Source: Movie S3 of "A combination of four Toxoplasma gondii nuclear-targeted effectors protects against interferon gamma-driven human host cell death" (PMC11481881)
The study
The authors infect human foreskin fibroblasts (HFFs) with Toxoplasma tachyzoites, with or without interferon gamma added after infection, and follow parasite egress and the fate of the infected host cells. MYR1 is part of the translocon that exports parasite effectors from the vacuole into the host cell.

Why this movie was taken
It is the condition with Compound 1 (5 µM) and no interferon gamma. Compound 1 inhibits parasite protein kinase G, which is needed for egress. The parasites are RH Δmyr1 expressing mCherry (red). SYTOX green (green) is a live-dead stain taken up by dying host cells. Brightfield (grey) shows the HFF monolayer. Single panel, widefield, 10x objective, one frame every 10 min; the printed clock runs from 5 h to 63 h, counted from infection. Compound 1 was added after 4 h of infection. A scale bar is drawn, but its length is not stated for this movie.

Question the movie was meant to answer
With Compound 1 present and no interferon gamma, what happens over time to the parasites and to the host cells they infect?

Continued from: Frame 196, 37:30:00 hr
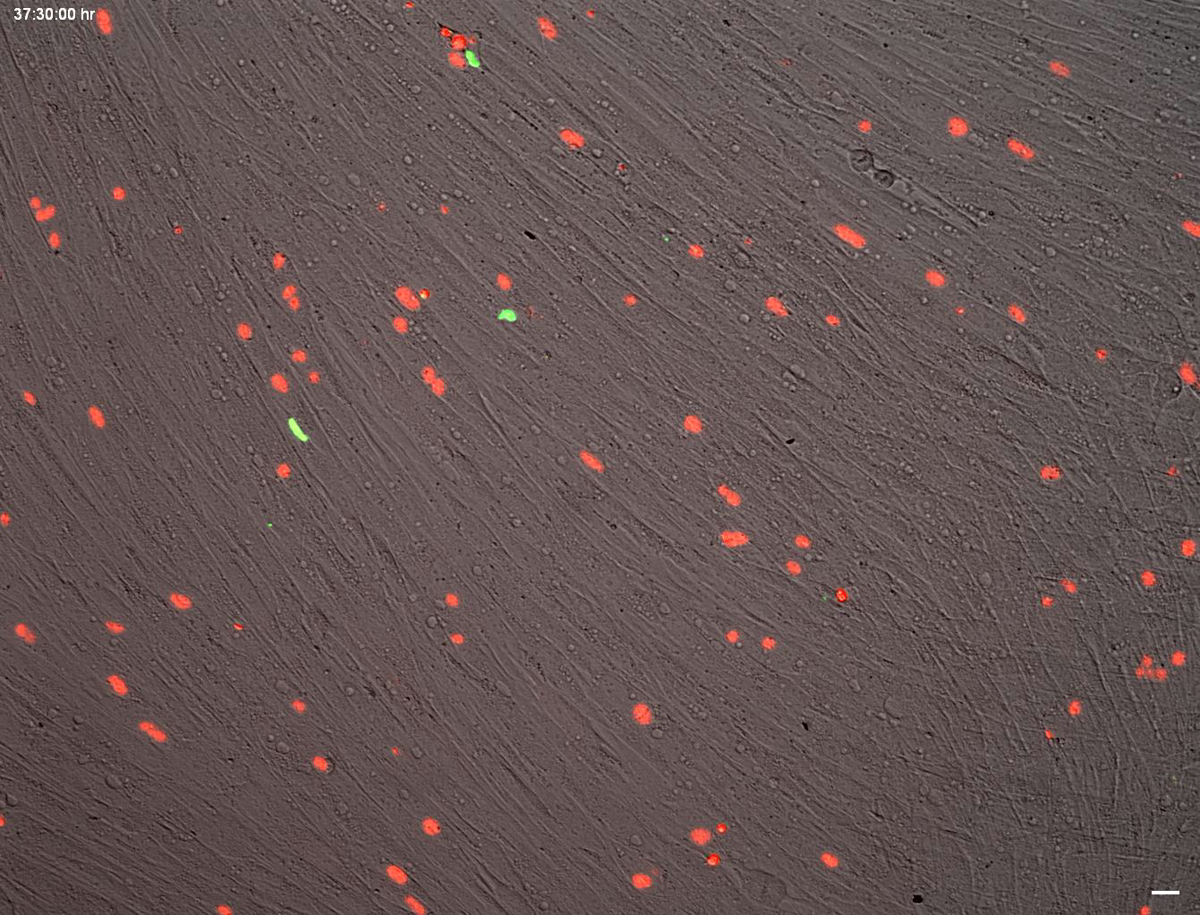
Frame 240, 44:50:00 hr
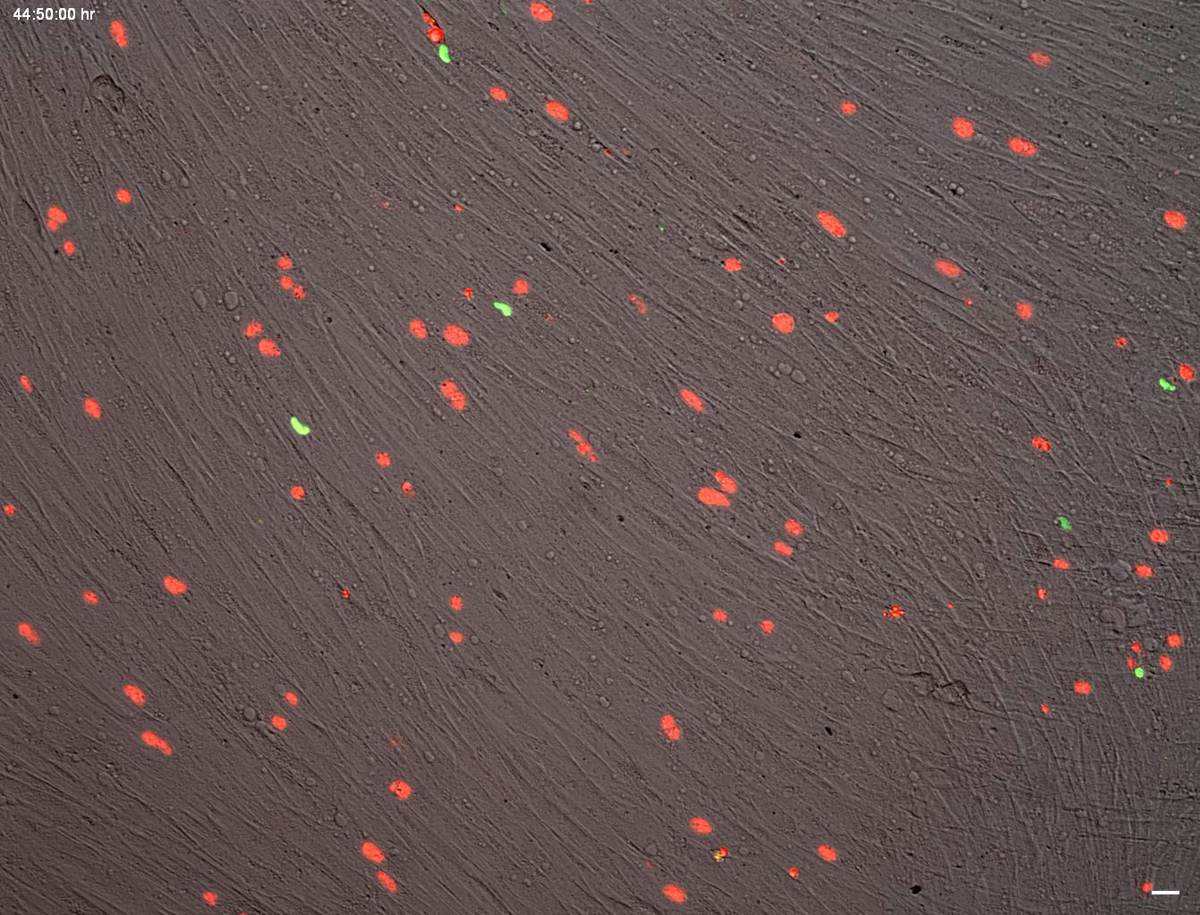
Host cell death becomes more frequent but still strikes single cells, while most broods persist in live fibroblasts. Toward the right edge, SYTOX bodies appear beside a vacuole by 39:50 and within a small cluster by 41:50. Between those sites large, pale lobes swell up from 42:10, without mCherry or SYTOX, while a faint SYTOX body appears at their margin at 42:50 and brightens to 44:50; this may be a cell blebbing as it dies and its nucleus slowly becoming stainable, but whether it was infected is unclear. SYTOX lies beside mCherry rather than across it, so host nuclei are probably stained. Near the bottom, the second vacuole of the cluster to condense gains overlapping SYTOX from 43:20, about nine hours after it contracted.

Some vacuoles also lose their smooth outline. The dense body loosens into lobes and fragments, a mid-field spindle-shaped vacuole becomes ragged from about 43:20, and a small one stretches and starts to separate into two pieces by 44:50. Rupture, parasite degradation or host deformation could explain this; the pieces separate over hours and stay nearby, which argues against normal egress.

The smooth vacuole beside the top cluster moves away along the fibroblasts, so it probably occupied a living neighbour. Other vacuoles enlarge little, and the monolayer stays continuous, with transiently rounded pairs suggesting continuing fibroblast division.

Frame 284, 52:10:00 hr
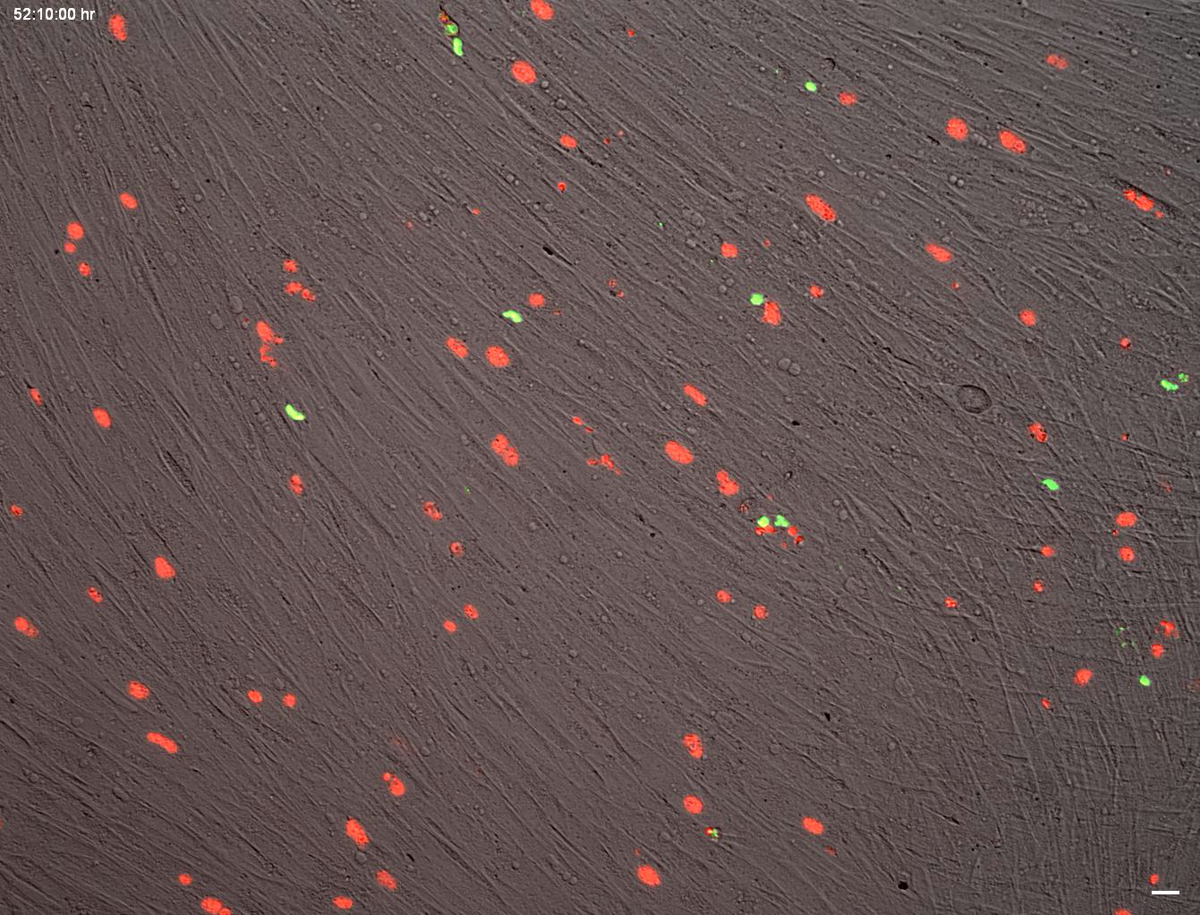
Host death continues, and retained parasites now die with or after their hosts. Of two neighbouring vacuoles below mid-field, the first has a host that pulls into dark processes at 45:30, and SYTOX appears beside its brood at 46:10. The second brood spreads and breaks up at 49:10 as its host balloons into a clear sphere holding some of the mCherry; SYTOX enters by 50:10, and the sphere then collapses. Swelling just before the membrane fails suggests lytic death. A large vacuole above them has a host that stretches taut from 48:20, then recoils and shows SYTOX by 49:20; its mCherry brood loses its round shape but stays together.

Among parasites in already dead hosts, SYTOX enters one vacuole of the older top cluster at about 47:30 as its mCherry fades. In the small right-hand cluster a brood becomes a loose patch of SYTOX-positive dots between 47:30 and 48:50, and at the right edge another loses its mCherry within ten minutes at 51:20 and leaves SYTOX dots. These are probably dead parasites that stay where they lay, so SYTOX no longer reports only host nuclei.

The ragged mid-field vacuole breaks into pieces over hours without SYTOX, too slowly for egress and perhaps reflecting degradation. Near the top, a rounded cell without obvious mCherry precedes SYTOX at 49:00, so uninfected fibroblasts may occasionally die. Most broods remain intact in a continuous monolayer.

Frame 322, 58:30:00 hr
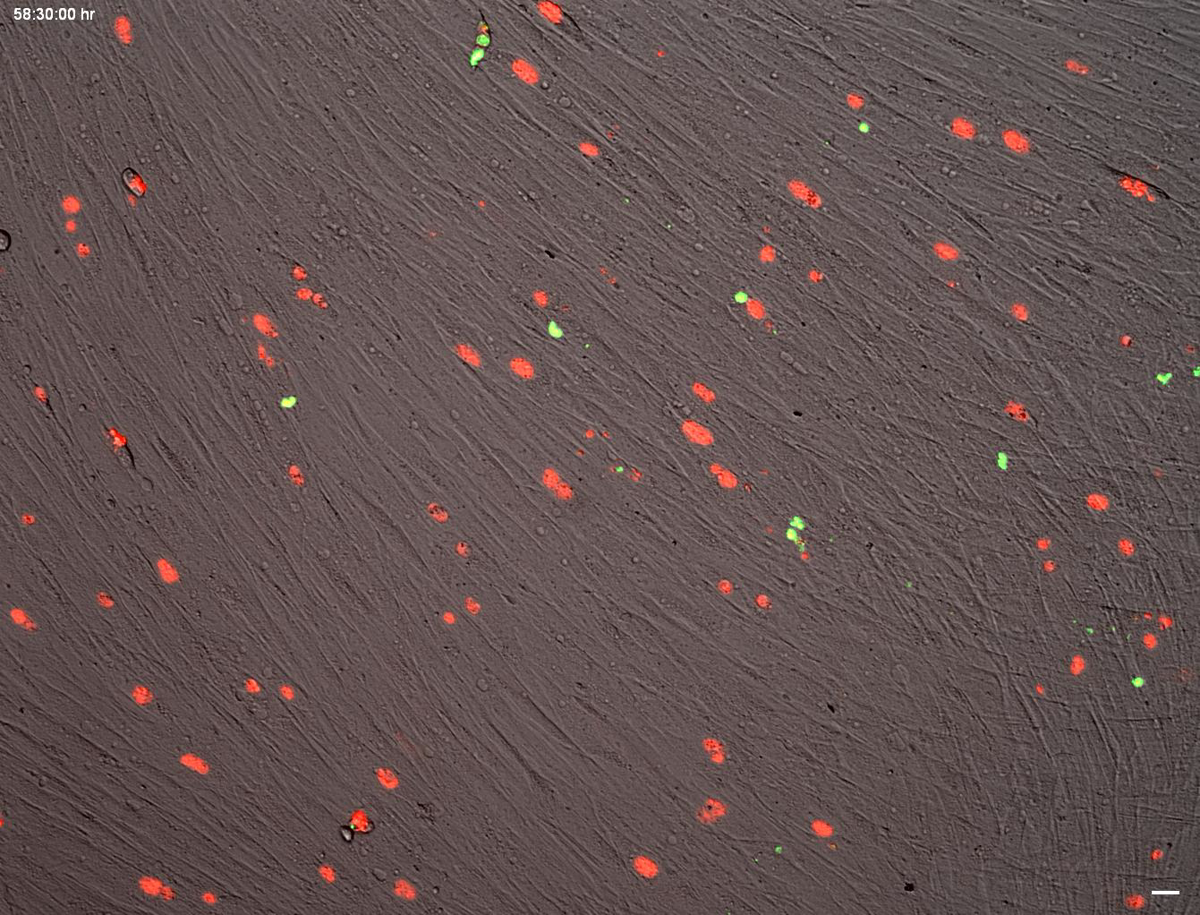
Parasites remain held in their vacuoles long after egress becomes widespread in the untreated companion movie at about 33 hours, consistent with protein kinase G block, while more of their hosts contract. Three infected fibroblasts on the left side of the monolayer pull in one after another: the lowest from about 54:30, the middle one at 57:10 with blebs, and the uppermost from 57:40. Each collapses within a frame or a few around a brood that stays compact, apart from a small piece left beside the uppermost. SYTOX is absent except for a speck at the lowest by 58:30, so membranes have probably not fully failed.

Parasites whose hosts died earlier are now being lost. Below mid-field, the two broods beside SYTOX bodies dwindle to a small mCherry remnant by 58:30. A small upper vacuole loses its mCherry within ten minutes at 52:50, and a faint SYTOX speck lies there by 53:10, so its parasites probably lysed. The ragged mid-field vacuole gains SYTOX by 53:30, making parasite death likelier than simple deformation.

One SYTOX-flanked vacuole sheds fragments from 53:30 that fade, with a SYTOX speck beside them by 56:10, and found no visible infections. Most broods persist with little further growth, in a largely continuous monolayer.

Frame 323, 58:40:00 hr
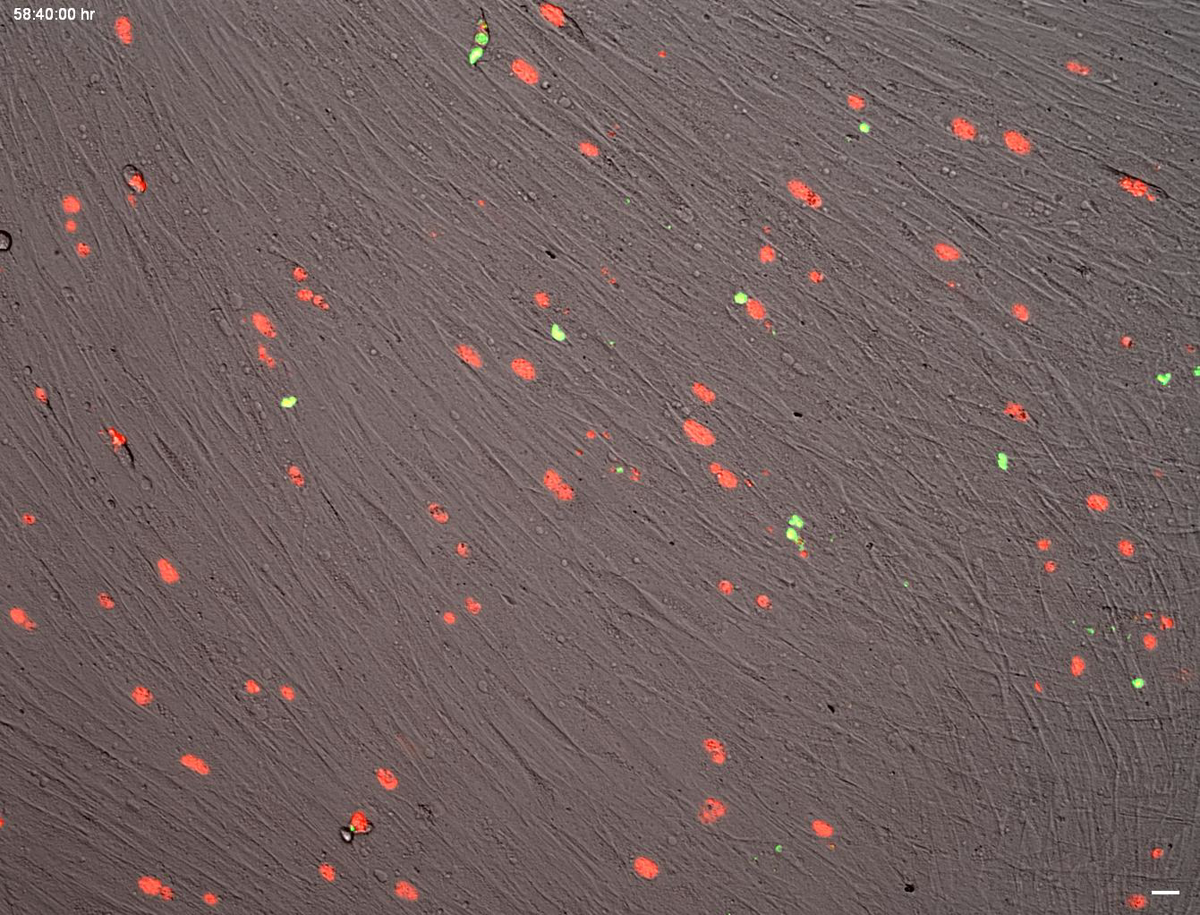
The infected monolayer barely changes over these ten minutes: the same broods stay in place, no mCherry-positive vacuole scatters, and no new SYTOX body appears. A parasite division takes hours, so growth would not show. Escape by gliding takes only minutes, so the stillness fits egress remaining blocked, although one short interval is weak evidence.

The clearest movement is in the uppermost of the three contracting hosts on the left. Its rounded body draws in further beside its mCherry brood without gaining SYTOX, so it is probably still collapsing before its membrane fails. The lowest keeps only a marginal SYTOX speck, and the middle one is unchanged. At the top edge, the host of a large vacuole shows a darker border, perhaps the start of another contraction, but one frame cannot separate that from a small focus change.

SYTOX-positive remnants persist, and neighbouring fibroblasts stay spread.

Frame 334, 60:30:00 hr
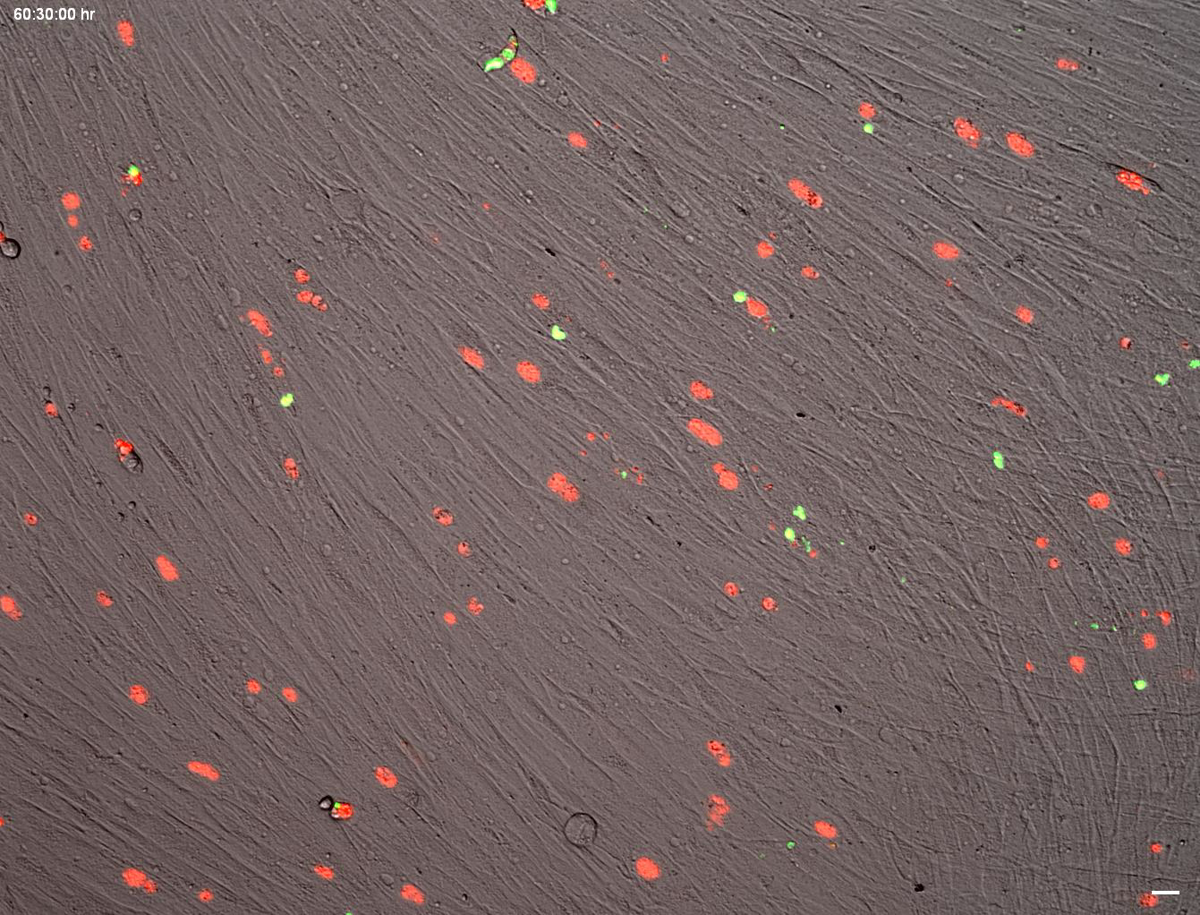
Infected hosts that were contracting are now losing membrane integrity, completing a sequence that can be timed. The uppermost of the three on the left stops shrinking and swells from about 58:50 into a pale, clear sphere by 59:30, still SYTOX-negative. At 59:40 the sphere has collapsed and SYTOX lies beside its mCherry brood, about two hours after the cell began to contract. Swelling just before stain entry suggests lytic membrane failure. At the top edge, the darkened host retracts its edge and SYTOX also appears by 59:40 beside the large vacuole, so that border was a real contraction. The lowest host gains a clearer SYTOX spot, but the middle one, now more compact, remains SYTOX-negative, so the delay varies between cells.

None of these broods scatters: apart from a few loose pieces beside the uppermost, mCherry stays beside the dying host, so death occurs without visible egress. A rounded cell at the left edge, now seen beside mCherry, may be another infected host contracting.

Round, mCherry-negative cells appear briefly elsewhere, one becoming a doublet by 60:10. They are probably dividing fibroblasts, although the shortest-lived could be loose cells drifting past. Most other broods are unchanged in a largely continuous monolayer.

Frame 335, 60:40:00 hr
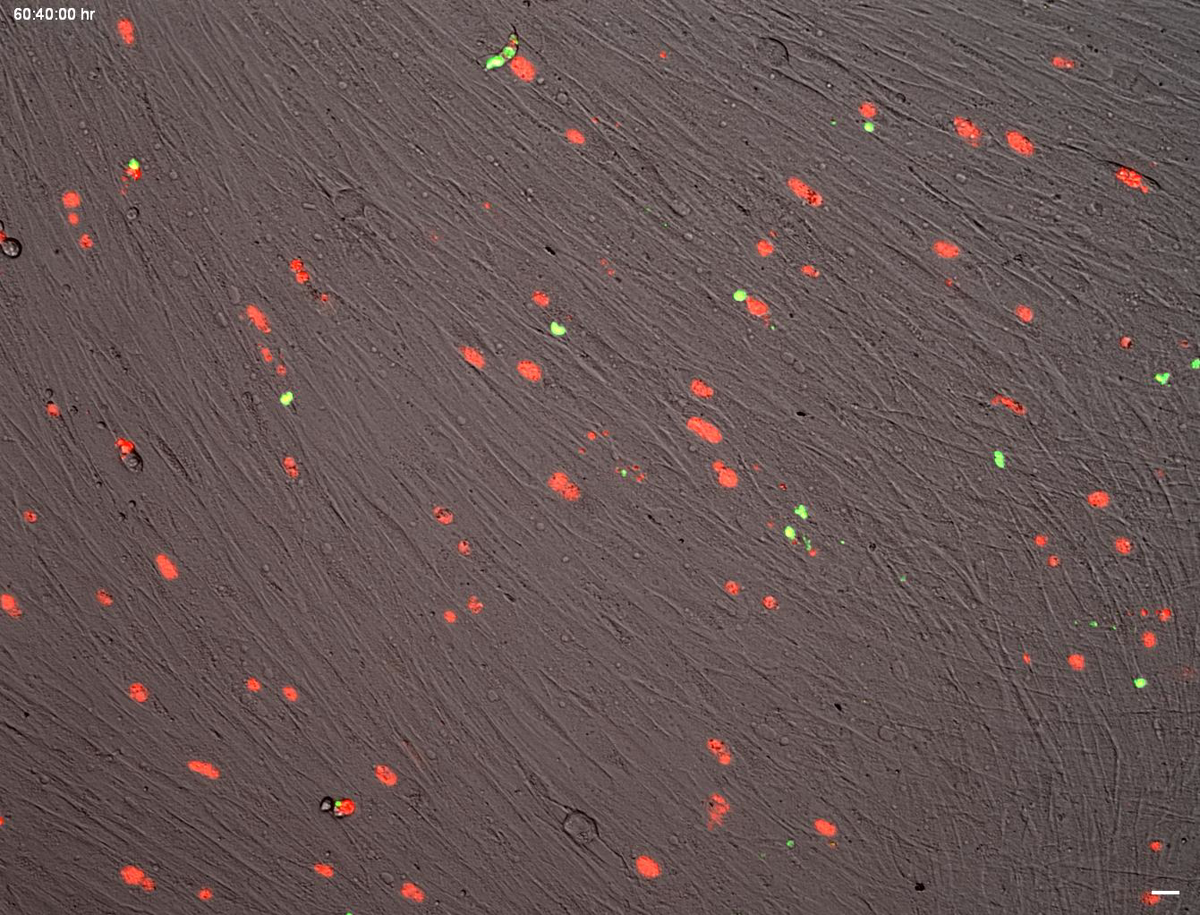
One infected host fails abruptly. In a cluster of three vacuoles left of centre, the outermost brood loses most of its mCherry within ten minutes, leaving a small spot at the rim of a pale, swollen outline that was not there before and that holds only a faint mCherry haze. The haze suggests that parasites broke open and released mCherry into a ballooned host cell, as in the swelling seen before SYTOX entry in a host on the left. No SYTOX appears there yet.

The touching brood is pulled about a vacuole's width along the fibroblast axis until it meets the third, and dark debris lines the gap, as if tension was released when the host gave way. The speed is close to that of egress, but no separate parasites are seen around the site, so lysis is likelier than escape with protein kinase G inhibited. New vacuoles nearby would favour escape.

At the top edge, the SYTOX-flanked brood is no longer in view, having detached or moved out of the field. Near the bottom, a large rounded cell now shows processes at both ends, probably a fibroblast respreading. The middle contracting host remains SYTOX-negative, and most broods are unchanged.

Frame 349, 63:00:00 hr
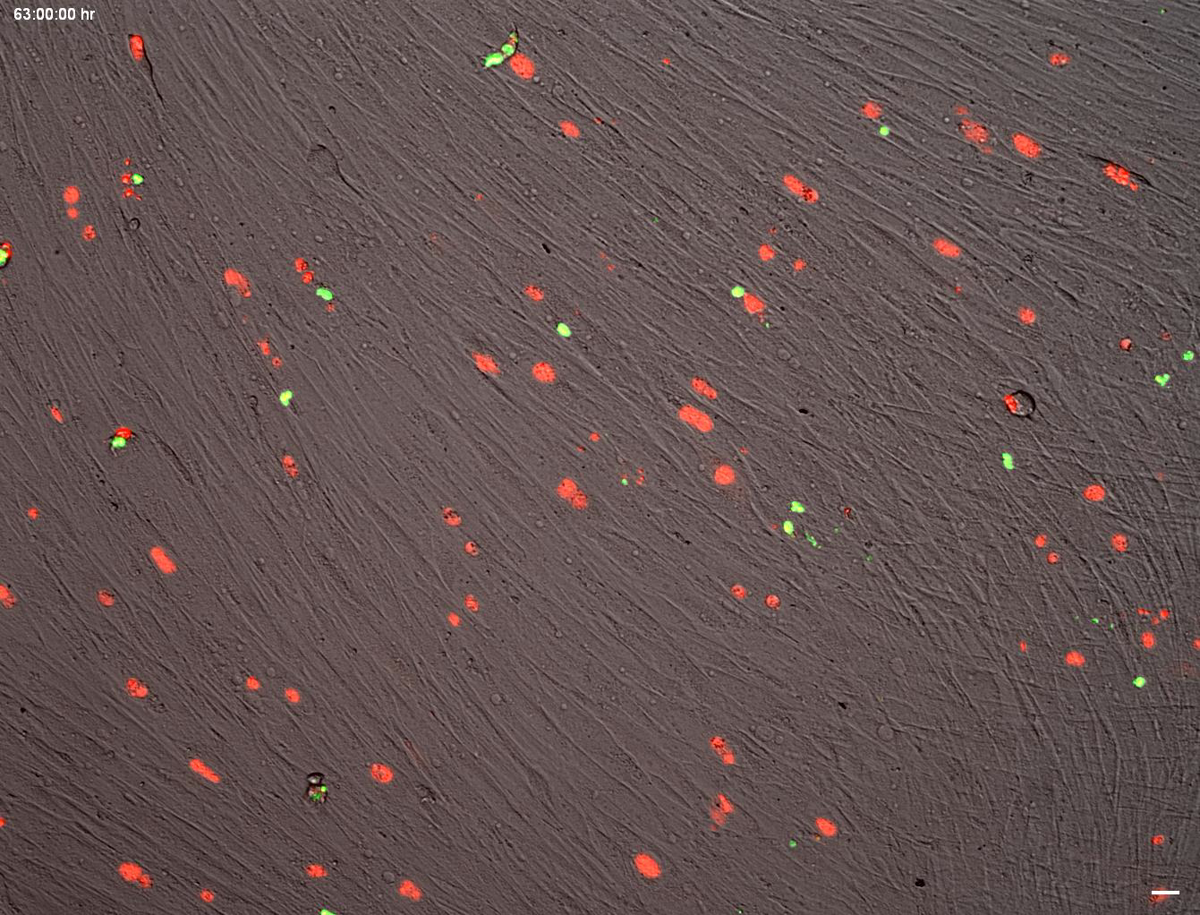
Infected hosts keep dying singly, and the abrupt failure at 60:40 is confirmed as a host death. SYTOX appears in a nucleus-like body beside the lost brood at 61:00 and is bright by 61:20, with no obvious new vacuoles nearby, although parasites that entered recently might be too small to see.

The middle contracting host on the left swells from 61:00 into a clear sphere, and SYTOX enters at 61:30 and condenses to a compact body by 61:50. Swelling before the membrane fails suggests lytic death, about four hours after contraction. The left-edge host gains SYTOX at 61:00, swells by 61:20 and then collapses around its brood, confirming that it was dying.

Parasites then fail in some dead hosts: the lowest brood loses its mCherry abruptly at 61:20, when SYTOX spreads through its remains, and the uppermost breaks into small pieces by 63:00. Toward the right, another host rounds up around its brood at 62:50, still without SYTOX.

At 63 hours, only about one mCherry-positive vacuole in ten has SYTOX touching or close beside it, and most broods remain in spread fibroblasts, fitting sustained egress block with gradual, asynchronous host death even without interferon gamma.

